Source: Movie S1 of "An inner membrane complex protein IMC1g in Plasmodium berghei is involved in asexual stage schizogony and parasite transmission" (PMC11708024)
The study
The inner membrane complex lies under the parasite's plasma membrane. The authors fused the parasite's own IMC1g to an HA tag and a destabilizing domain (line PbIMC1g cKD). With the drug trimethoprim (TMP) the fusion protein is stabilized; without TMP it is depleted. They compare parasites with and without TMP at several life-cycle stages.

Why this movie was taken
It is the [+] TMP condition (protein present), the control for the [-] TMP movie, in a motility assay of ookinetes, the motile mosquito stage. Morphologically normal ookinetes from 24 h cultures were mixed with an equal volume of Matrigel and filmed at 19 °C (listed as 100×). The frames are a single greyscale panel; no fluorescent marker is described. The series is said to last 30 min, but the frame interval is given as 10 s in one place and 20 s in another, and neither fits the file's 351 frames, so the timing is uncertain. No clock or scale bar is visible.

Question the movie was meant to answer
Does an ookinete with IMC1g present move in Matrigel and, if so, how, how fast and along what path?

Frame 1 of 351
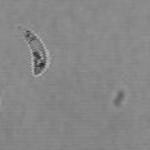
This is a single ookinete, the motile form a *Plasmodium* zygote becomes in the mosquito gut, embedded in Matrigel as a stand-in for the tissue it must cross to reach the midgut's basal side. It has no cilia and does not crawl by lamellipodia. From work on ookinetes and related stages, micronemes at the apical end secrete adhesins such as CTRP, and actin with myosin A, anchored in the inner membrane complex, drives them rearward so the cell glides forward. That complex, with its alveolin network and subpellicular microtubules, also sets the cell's curved shape, and in gels this chirality commonly gives a corkscrew path. IMC1g belongs to this layer. Here TMP stabilizes the tagged protein, so the movie tests whether a cell with IMC1g present can glide, and sets the baseline for depletion.

The ookinete has completed its elongation: it is a smooth crescent, one end tapered and the other broader and blunt, with no round zygote remnant. The dark clumps, mostly in its broader half, are probably haemozoin inherited from the female gamete; the paler zone may hold the nucleus. These clumps should reveal any rolling. One still frame cannot show motion, or which end is apical. The out-of-focus body nearby is unidentified, but may serve as a reference for drift.

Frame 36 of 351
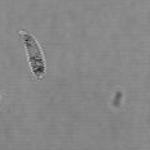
The ookinete is flexing and probably starting to roll in the gel, but it is not yet gliding. Through about frame 24 it holds its crescent almost in place; then its narrow end turns outward, with a brief waist behind it at frame 30, and by frame 36 the whole cell is slimmer and straighter. The pigment clumps have also rearranged, which fits a curved, fairly stiff cell turning about its long axis so that its bend is seen more edge-on. Active bending or tilting could contribute. The nearby body shifts only slightly, so drift alone cannot explain this.

The pale tip now in focus suggests the faint speck in frame 1 was part of the cell lying out of plane, so the narrow end extends further than I described. Actomyosin force is probably acting along a curved pellicle without enough productive grip on the matrix to advance. The waist may be a squeeze by the gel or a twist seen in projection; it did not travel along the body, as passage through a fixed pore would predict. The leading end remains unknown.

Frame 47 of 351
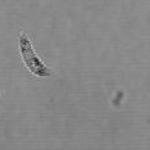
The ookinete is rolling about its long axis, almost in place. Its bend opens to one side at frame 36, nearly vanishes by frames 40-41, and opens to the opposite side by frame 47, as a stiff crescent would look after about half a turn. The pigment supports this: clumps shift across the cell's width, while the pale zone stays between the two pigmented regions. The broader end also changes from a pale dot to a dark point as it swings sideways, probably as it passes through focus, so its earlier bluntness was partly foreshortening. Active bending is less likely but not excluded.

The narrow end and the cell's midpoint barely advance, and the neighbouring body stays put. Surface motors are probably pulling obliquely to the axis, giving torque without much forward thrust; in other ookinetes, this rotation combined with advance makes the corkscrew path. Handedness and leading end remain unresolved.

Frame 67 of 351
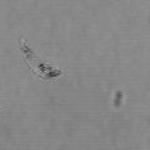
The ookinete has now begun to glide, with its broader, pigment-rich end leading. That end pushes ahead, faster up to about frame 54, while the pale narrow end follows by a smaller amount and the pigment clumps move forward with the cell. The end-to-end distance barely changes, so this is transport of the whole cell by roughly a seventh of its length, not stretching. The neighbouring body stays in place, apart from a slight tilt, which argues against drift.

Ookinetes normally glide apical end first, so the broad end is probably apical and the narrow end posterior. The surface motors now seem to get productive grip from the matrix. The cell also turns toward its concave side, as expected if a stiff pellicle steers it along its own curve. The bend stays open to the same side, so the earlier rolling has slowed or paused. The outline fades around frames 60-64, probably because the body shifts or tilts in depth, so some motion may be hidden.

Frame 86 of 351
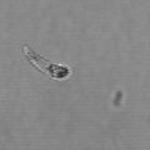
The ookinete keeps gliding with its broad, pigment-rich end in front. Both ends and the pigment advance by about a seventh of a cell length while the neighbouring body stays put. The front gains most of its distance by about frame 77 and then slows in projection, while the narrow end keeps following. This second advance in the same direction strengthens the view that the broad end is apical, with surface adhesins still being pulled rearward.

The cell's axis continues to turn toward its concave side, so the stiff pellicle is probably still steering it along a curve. Meanwhile, its bend flattens, the front looks rounder with a stronger halo, and the separate pigment clumps draw together. Most likely, the front is tilting out of the focal plane as rolling resumes, which would suit a corkscrew path and hide some forward travel. Local swelling or pigment movement inside the cell is possible but less likely. Handedness remains unresolved.

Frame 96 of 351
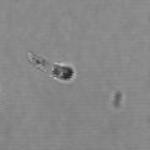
The ookinete is still gliding with its pigment-rich end in front, but in an uneven way. It barely advances until about frame 93, then moves on by frame 96. Over the interval the front gains roughly a twelfth of a cell length, while the narrow end moves nearly twice as far and swings partly sideways. The axis therefore keeps turning toward the concave side, and the neighbouring body stays put. The pause and restart probably reflect surface adhesins losing and regaining grip on the matrix, though travel in depth could look like a pause.

The late advance comes with a change in depth or roll. The rear half's outline fades and its bend flattens, while the front's pigment darkens and regroups around a pale gap. The projected length shrinks only slightly, so tilting with some rolling explains this better than contraction. This fits advance coupled to rotation, but no full corkscrew turn is visible yet, and handedness stays unresolved.

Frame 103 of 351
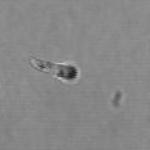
The ookinete now glides more steadily, with its pigment-rich end still leading. The front advances about a twelfth of a cell length with no clear pause, a little faster per frame than its average since gliding began. Surface grip on the matrix is therefore probably being renewed about as fast as adhesins are carried rearward, although movement in depth could still distort the apparent speed.

The narrow rear does more than follow: it swings sideways mainly between frames 97 and 99, then trails forward along the new axis. The projected length hardly changes, so the cell pivots as a fairly stiff body around its front, turning further toward its concave side. Meanwhile, the rear outline and its curve become clear again, and the front's pigment separates around a pale band. Together these changes suggest a small roll or tilt accompanying forward travel, with the front still out of the focal plane. They are too small to establish a full helical turn or its handedness.

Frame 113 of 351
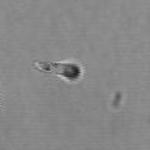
The ookinete keeps gliding with its pigment-rich end in front, but more slowly in projection. The front creeps forward without a clear pause, gaining about a fifteenth of a cell length, roughly half its previous rate per frame. The narrow rear moves about twice as far, partly sideways, so the axis again turns toward the cell's concave side while the neighbouring body stays put. Rearward pulling on surface adhesins therefore probably continues, with the curved pellicle still steering.

The slower front may reflect a more out-of-plane path rather than weaker force. The projected length falls slightly, the rear's bend flattens, and the front's two pigment clumps merge into one mass with a paler centre. In the rear half, dark spots come to lie near opposite margins. A stiff cell rolling a little and tilting in depth would explain these changes together; slight contraction is possible but less likely. The roll looks partial, so a full corkscrew turn and its handedness remain unproven.

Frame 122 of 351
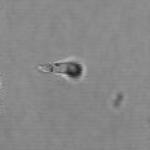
The ookinete is now mainly pivoting and rolling, with little forward travel of its pigment-rich front. The front gains only about a twentieth of a cell length, and the neighbouring body also shifts slightly the same way while tilting, so some of that gain may be drift or gel movement. The narrow rear moves about twice as far, partly sideways. The axis turns steadily by several degrees toward the concave side and the bend flattens, which drift alone would not produce.

Inside the rear half, the dark spot near one margin gives way to a narrow dark band across the cell, while the front's pigment forms a clearer ring around a pale centre. A partial roll of a fairly stiff cell, with the front tilted in depth, best explains both. Surface motors are therefore probably still generating torque, with thrust weaker or directed out of the plane. The narrowing beside the band could be local squeezing by the gel or a twist in projection. No full helical turn is visible.

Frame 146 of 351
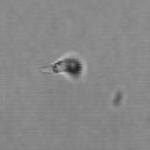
The ookinete has almost stopped advancing in projection and is turning more steeply in depth. Its pigment-rich front stays in place once the small shift of the neighbouring body is allowed for, while the narrow rear creeps steadily forward and sideways. The projected length falls by about a tenth, and the rear tip fades near the end. A stiff cell tilting as its rear follows a front heading up or down through the gel would explain this; a stall with slight contraction is possible, so thrust itself cannot be judged.

Rolling probably continues past edge-on. The dark band and adjacent spot in the rear half merge into a compact cluster, and from about frame 132 a slight bend returns that opens to the side opposite to the one seen from frame 47 to about frame 113. A stiff crescent that has rolled roughly half a turn further would look like this; active bending to the other side is possible. The axis still turns about 5 degrees toward what is now the convex side, so the heading lags behind the roll. The band moves forward with the rear instead of staying fixed in the matrix, which favours pigment over squeezing at a fixed gel pore.

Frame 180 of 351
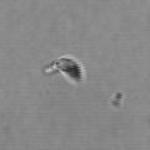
The ookinete is rolling its bend into full view and then resumes gliding along that curve, with the pigment-rich end still leading. Until about frame 174 the front makes little headway while the rear creeps forward; then, by frame 180, the front pushes out toward the concave side by roughly a tenth of a cell length and the rear follows by less. The neighbouring body barely moves during this late step, so it is not drift.

Relative to the direction of travel, the bend now opens clearly to the side it had at frame 1, having opened to the other side at frames 47-113. If the rolling went on in one sense, that is about one full turn, as in the corkscrew gliding reported for ookinetes in Matrigel (PMC4286792); rocking back and forth would give the same sequence in this view. The rounded front opens into a tapered half with its pigment drawn out along it, which supports the earlier idea that it was foreshortened by tilt. The pale tip's early sharpening is weaker evidence, because the neighbouring body also sharpens into two lobes, suggesting a focus shift. Active flexing could deepen the bend.

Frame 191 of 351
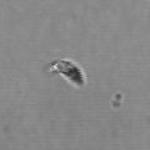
The ookinete keeps gliding along its own curve, now steadily, with the pigment-rich end leading. The front gains roughly a tenth of a cell length, far more than the slight shift of the neighbouring body. The pale rear moves a little further, along the line of its own tail into the space the body has just left. Following a curved track this way fits a stiff pellicle being steered as surface adhesins are pulled rearward, and the axis turns several degrees further toward the concave side.

The elbow between tail and body softens as the exposed tail shortens. The concave notch advances little, so the tail may be slipping past a tight spot in the gel, but tilting or active straightening could look similar. The tail also becomes mottled, and the front pigment opens around a paler centre late on, which suggests a small roll or depth change. Both bend and path keep opening to the same side, so rolling is slow here compared with steering along the curve.

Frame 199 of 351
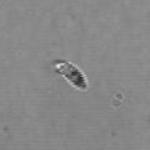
The ookinete is gliding faster along its curve, still with the pigment-rich end in front. The front pigment advances steadily by nearly a tenth of a cell length in only eight frames, about one and a half times its rate over the previous interval, while the neighbouring body barely shifts. The rear follows at a somewhat lower rate and the end-to-end length is almost unchanged, so the cell is carried forward whole. Surface adhesins are probably being pulled rearward with good grip, and the axis turns several more degrees toward the concave side, as expected if the stiff pellicle is steering.

The concave notch now moves forward with the cell, though somewhat less than the ends do. That weakens my suggestion of a tight spot fixed in the gel and favours a bend that belongs to the cell and is seen from a changing angle. The body looks straighter and its pigment separates into clumps, which would fit the bend slowly rolling toward edge-on; however, the neighbouring body also changes contrast, so a focus shift contributes.

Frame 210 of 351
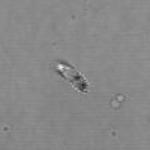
The ookinete glides on with its pigment-rich end in front at almost the same pace. The pigment and the cell's middle advance by about a tenth of a cell length over these eleven frames, close to their previous rate per frame, while the pale rear moves only about half as far. Unattached specks and the neighbouring body hardly shift, so this is real gliding: adhesins are probably still being pulled rearward with steady grip. The leading outline appears to gain less than the pigment, but its bright border is being lost as the focus changes, so it is the poorer tracer. The axis turns several degrees further toward the former concave side.

The cell also straightens. The notch behind the pale rear fades until the two flanks run almost parallel, and the front pigment separates into two clumps. A stiff crescent rolling its bend toward edge-on would do this, as it did near frame 40, though active straightening is possible. The focus shifts across the whole field, inverting the neighbouring body's contrast, so the lost halo and part of the pigment change cannot count as evidence of roll.

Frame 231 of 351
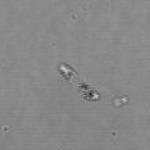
The ookinete is gliding on while its front levels out into the focal plane and veers to a new heading. A pale, pigment-free tip appears ahead of the pigment by frame 213 and sharpens by 217, so the pigmented edge I took as the front at frame 210 was probably not the true apical end. That early gain is thus partly unmasking; the pigment is a better tracer, and both clumps advance steadily by about a fifth of a cell length, turning toward the neighbouring body after about frame 224.

The rear creeps forward early, then nearly stalls, so projected length grows by about a quarter. The clumps keep their spacing, so uniform stretching is unlikely. A stiff, curved cell tilting and rolling would explain this best, though local extension at the paler, narrower middle or a gel squeeze is possible. The veer begins to open the bend toward the side opposite to that at frame 199, which fits rolling past edge-on. The distant specks stay fixed while the neighbouring body shifts and turns, perhaps because the ookinete deforms the gel locally.

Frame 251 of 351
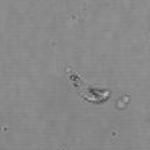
The ookinete is gliding steadily with its front half swung flat into view, steering along its own curve. The pale tip ahead of the pigment advances by nearly a fifth of a cell length, and the nearest pigment clump by about a seventh. The rear follows by less, so the bend deepens while end-to-end distance hardly changes. From about frame 244, the front opens into a crescent with a sharp convex edge and pigment drawn into a streak, and it heads toward its concave side.

That concave side is opposite to the one at frames 146-199 and the same as at frames 47-113. The bend has thus switched side three times, and this switch comes about 180-200 frames and roughly one cell length of travel after the first one in the same direction. A stiff pellicle rolling on in one sense as it advances, a corkscrew, would explain this most simply; rocking or active flexing is possible.

The rear outline fades and breaks into spots while the neighbouring body keeps similar focus, so the tail probably lies at another depth. The neighbouring body shifts and turns as the tip approaches, while distant specks stay put, supporting local gel deformation.

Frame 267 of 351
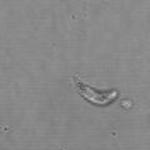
The ookinete keeps gliding at a similar pace, now as one continuous crescent lying mostly in the focal plane. Its pale front tip advances steadily by about a sixth of a cell length. The rear moves slightly further, into space the body has just left, and the axis turns several degrees toward the concave side. Rearward pulling on surface adhesins along a stiff, curved pellicle would explain this track-following.

Both flanks sharpen progressively from front to rear, while the rear pigment cluster travels forward with the cell. This supports the idea that the tail lay at another depth and is now following the front onto its level. The front pigment leaves the concave flank for mid-width and loses contrast by frame 262, suggesting a small roll, though pigment movement inside the cell is possible. The bend stays open to the side it has just switched to, so any roll within this interval is small.

As the gap narrows, the neighbouring body shifts ahead of the tip and its two lobes merge into one outline, probably by turning end-on. Distant specks stay fixed, which again favours local gel displacement.

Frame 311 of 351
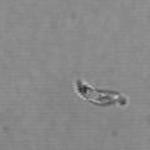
The ookinete has almost stopped gliding in projection and seems to be turning its front into another depth. Its front tip gains only about a twentieth of a cell length, mostly by about frame 282, and the rear gains about a tenth before halting near frame 289. The earlier pace would have carried it much further.

The front and middle blur through frames 282-296 while the rear pigment and distant specks stay fairly sharp, so the cell is probably tilting. The front is now pale inside a dark border, the reverse of the dark front with a bright halo at frames 113-180, so it probably tilts the opposite way in depth this time. Its concave side also opens out, as partial rolling of a stiff crescent would produce, though active straightening is possible. The later focus shift blurs the specks and changes contrast, so the darker rear and reappearing pigment cannot be read as biology.

The neighbouring body moves back toward the tip until the two touch in projection. Surface motors may be pulling it or the gel rearward through adhesins, but elastic recoil could do the same. Whether it obstructs the cell is unclear.

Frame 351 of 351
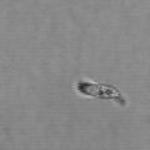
The ookinete ends the movie rolling almost in place, with forward gliding still stalled. Its front tip makes no clear gain and its rear creeps only slightly, yet from about frame 324 the middle swings sideways toward the former concave side by roughly an eighth of a cell length. The crescent straightens into an oval, and the front half now curves slightly the opposite way. A stiff, curved pellicle turning its bend past edge-on, as in frames 36-47, would explain this; active straightening is possible. Surface motors are probably still producing torque with little thrust. The rear pigment's arc and the two resolved clumps are weaker evidence, because focus changes after frame 331.

The neighbouring body moves slightly away, then elongates against the tip, so steady rearward pulling looks less likely; tethering and obstruction remain unproven.

Overall, this ookinete with IMC1g stabilized can glide, intermittently, pigment-rich end first. Its bend has switched side four times (near frames 40, 120-130, 215-235 and 332) and its heading swings first one way, then the other, then back, which most simply means nearly two corkscrew turns. One plane cannot exclude rocking or give the handedness, and the uncertain timing and missing scale preclude an absolute speed.

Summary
An ookinete glides when, as other work shows, actin and myosin A anchored in the inner membrane complex pull secreted surface adhesins rearward, while the alveolin-supported pellicle keeps the cell curved and fairly stiff. This cell, with IMC1g stabilized by TMP, starts as a complete crescent. It first rolls almost in place, its bend switching sides (frames 36-47). It then glides with its pigment-rich end leading (frames 47-122), turning toward its concave side and pausing briefly. Advance nearly stops in projection while the cell tilts in depth and the bend switches to the opposite side (about frames 122-174). Gliding resumes along that new curve (about frames 174-210), and without clear slowing the bend passes edge-on and opens to the other side again (by 251), with the heading swinging back. From about frames 270-290 advance stalls, and late rolling takes the bend past edge-on once more (frames 324-351). Net front displacement is roughly one and a half cell lengths. Surface motors probably kept working, with grip, torque and direction varying, but neither motors nor adhesins were visible.

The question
Yes: this IMC1g-positive ookinete moves in Matrigel, intermittently and pigment-rich end first. Its path is most simply a corkscrew: the bend opens to alternate sides four times, the heading swings to and fro by tens of degrees, and the front tilts to opposite depths at different times. One turn takes about 180-200 frames and roughly one cell length of travel. Rocking back and forth cannot be excluded from one plane, and handedness is unresolved; published tracks in Matrigel are left-handed (PMC4286792). Absolute speed is not measurable. If the file spans 30 min and the cell is about 10-12 µm long, net speed is only about 0.5 µm/min and a turn takes about 15 min, against published values near 5-10 µm/min and 1.6 min, whereas advance per turn (about 10 µm) is close to the published 12.6 ± 4.2 µm (PMC4286792). The geometry fits and the clock does not, so either this cell is very slow or the timing is wrong. In the [-] TMP movie the one cell stays within about a tenth of its length for 400 frames while its bend turns from face-on to edge-on. That fits IMC1g being needed for productive gliding, but one cell each cannot establish it.

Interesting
Rolling and advance can separate (frames 36-47, 324-351, and probably in the [-] TMP cell). Torque may persist when forward grip fails, although tilt or bending could mimic rolling. Stationary rotation is a described ookinete behaviour (PMC4286792). Confidence is moderate; fast 3D imaging with a surface marker, with and without TMP, would test it.

The neighbouring body moves ahead of the approaching tip while distant specks stay fixed (frames 231-267), then returns to touch it (by 311). The cell may deform the gel and then let it recoil, or adhere to the body. Displacement is fairly certain, cause uncertain; embedded beads for traction mapping, and adhesin mutants, would separate these.

Once gliding starts, the same pigment-rich end keeps leading through stalls and every switch of the bend. Polarity may therefore be fixed while roll and steering vary: heading turns toward whichever side the bend opens, with a short lag (frames 122-146). Ookinetes lacking another alveolin, IMC1h, still move but lose the helix (PMC4286792), so shape may set the path. Confidence in the lead is high, but apical identity is only probable; a live apical marker would settle it.

